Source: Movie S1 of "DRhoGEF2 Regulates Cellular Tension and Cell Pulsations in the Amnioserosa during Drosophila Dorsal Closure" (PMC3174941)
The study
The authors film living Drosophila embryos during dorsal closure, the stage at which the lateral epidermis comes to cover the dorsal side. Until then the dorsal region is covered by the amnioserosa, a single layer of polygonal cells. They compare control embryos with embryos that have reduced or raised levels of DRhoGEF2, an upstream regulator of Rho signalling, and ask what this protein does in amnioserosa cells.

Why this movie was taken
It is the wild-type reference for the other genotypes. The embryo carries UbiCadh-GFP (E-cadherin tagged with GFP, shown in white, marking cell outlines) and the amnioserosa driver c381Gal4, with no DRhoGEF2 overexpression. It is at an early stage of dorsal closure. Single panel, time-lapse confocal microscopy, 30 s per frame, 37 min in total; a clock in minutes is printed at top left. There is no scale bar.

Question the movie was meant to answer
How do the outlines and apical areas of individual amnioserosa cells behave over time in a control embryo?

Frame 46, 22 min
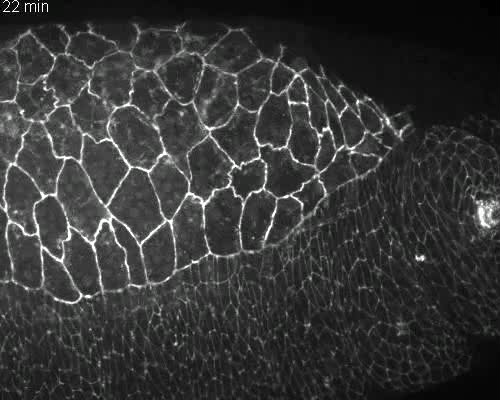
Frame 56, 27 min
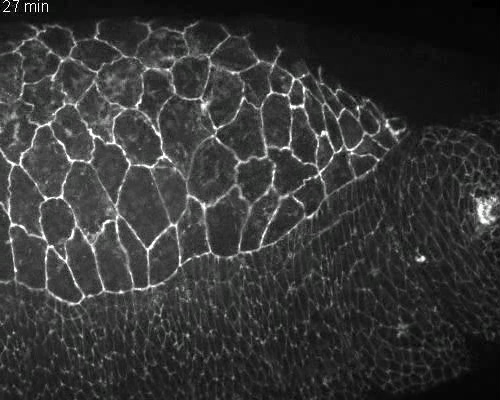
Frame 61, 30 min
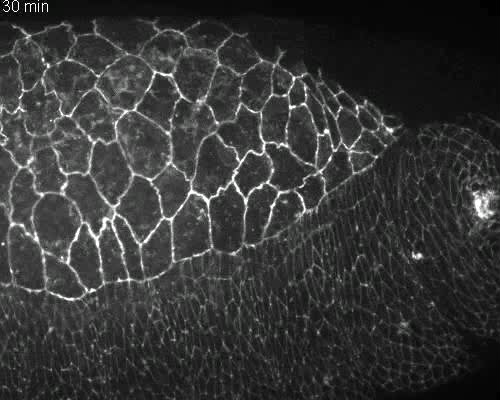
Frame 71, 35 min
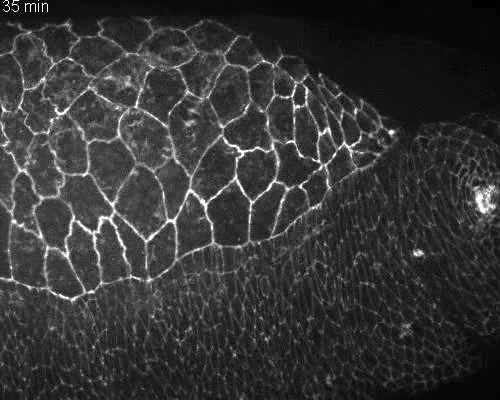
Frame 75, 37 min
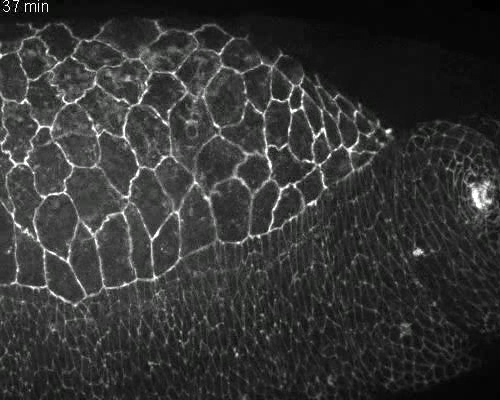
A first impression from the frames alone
A persistent E-cadherin focus at one junction is followed by arcs and a small ring in the middle of the adjoining cell's apex. Seen: from about 20 to 24 min the border between these two cells looks thick and double. By about 26 to 28 min a compact bright focus sits there, and it stays recognisable to about 33 min. From 33 to 35 min bright patches and short curved stripes appear inside the elongated cell, ventral to the focus. In the last frame they look like a small ring away from any junction. The notes do not describe this. It lasts several pulse periods, so it is more than one contraction. Inference: it could be a membrane fold or cell overlap that is internalised, E-cadherin drawn into a medial actomyosin network, a large endocytic structure, the start of a cell leaving the sheet, or a hemocyte beneath the sheet. Continuity between focus and ring is not proven.

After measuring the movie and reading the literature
Bright junction spot may be a crossing band
A bright spot on one cell border of the fly amnioserosa coincides with a faint separate band meeting that border, and may be the two overlapping in the image; depth was not tested, and the later 'ring' is clear in only one frame.

Depth, the decisive test, cannot be run: Movie S1 is one channel without a z-stack. What follows is one event in one embryo.

The amnioserosa covers the yolk sac and its outlines pulse during dorsal closure. The first reader saw a cadherin focus form at one border, then arcs and a ring inside the adjoining cell. The bright objects are real, but they begin earlier and elsewhere. A diffuse band emerges beside the right-hand junction of the oval cell at about frames 23-31. It is resolved from the left-hand junction in 14 of 15 even frames 30-58, and the gap closes from +26 to +11 px. The 'double border' is the band nearing that junction. The focus, in the top six of about 150 spots in 5 of 5 sampled frames from 52 to 60 and 0 of 7 later, appears as they meet.

In frames 60-68 the two cannot be separated. Two peaks reappear on the far side at frames 72-74, -8 to -11 px. The simplest account is one band that the sheet passes over. Since images are Z-projections unless specified, a band beneath the sheet would look like a focus where it overlaps a vertex. I give this about 55%. In Movie S2 one smudge stays fixed while neighbouring junctions shift, which shows such independent signal can occur, though its depth is unknown too.

Several results count against it. The lower kymograph is continuous, but the junction overlies the band there in frames 40-57. Interior texture in the target window drifts oppositely to the junctions on average, yet step by step it correlates with them (0.64; 5 same-sign and 2 opposite of 12 samples), and 2 of 6 windows show almost equal drift. That leaves room for a basal overlap between amnioserosa cells, about 27%, and does not exclude that the late patches are separate.

The ring is clean in 1 frame. Its template finds 36 hits in that frame, itself included, so it needs no special explanation. No cell in the region leaves the sheet by the end, unlike described delaminations.

Movie S7 contains a vertex-attached cadherin loop, a different behaviour. The source text and Figs 3, 5 and 6 do not mention the band or focus; the nearest opened paper describes DE-cadherin vesicles, not bands. This is a caution about one projected bright spot, not evidence about how cadherin foci arise.

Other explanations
1. Basal overlap or tilted lateral membrane of amnioserosa cells (about 0.27). For: band parallel to the left junction at frames 43-53, then merging with it; interior texture partly coupled to junctions. Against: the band starts beside the opposite junction and seems to continue past the left one, which the basal edge of one junction would not do; a sliding basal lamella could.
2. Hemocyte or other motile cell under the sheet (about 0.07). Against: thin shape, slow drift; no marker, and no paper found.
3. Cadherin drawn into the medial network, or a large endocytic structure (about 0.08). For: large DE-cadherin vesicles are described; continuity of the band through frames 60-68 is not resolved, so the late patches could be separate. Against: the band precedes the focus by more than 20 frames; the paper reports medial myosin, not medial cadherin.
4. Cell leaving the sheet (about 0.01). Against: no cell in the region loses its apex by frame 75; delamination ends in a rosette or new junction.
5. Compression alone (about 0.02); it could shape the one-frame ring.

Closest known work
Nearest opened: PMC3208594 (by keyword), Ubi-DE-cadherin-GFP in dorsal closure with DE-cadherin antibody taken into large, partly basal vesicles. Same: non-junctional cadherin at this stage and with this marker. Different: vesicles, not a long band meeting a vertex. Left as new: only one undescribed band-vertex event, of unknown depth. Others: PMC3174941 (source, opened), no mention. PMC6291457 (by keyword), junction length and endocytosis; passages hold no focus or ring. PMC12402285 (by keyword), delamination by rosette or new junction, with actin puncta at junctions; no cell is lost here. PMC9574642 (by keyword), the amnioserosa covers the yolk sac; no such band described.

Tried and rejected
Ring as distinctive: rejected, 36 template hits in frame 75 including itself. Focus persistent to 33 min: rank falls after frame 60. Lower kymograph as proof of continuity: rejected, junction and band coincide there in frames 40-57. Masked cross-correlation as proof of independence: not supportive step by step (r 0.01-0.85 over 6 windows, 0.64 at the target); junction halos may leak into the interior. Dorsal patch in S1 as a second example: unclear. Earlier crossing of the right-hand junction at frames 5-16: faint, not counted. S7 loop as a repeat: stays on its vertex.

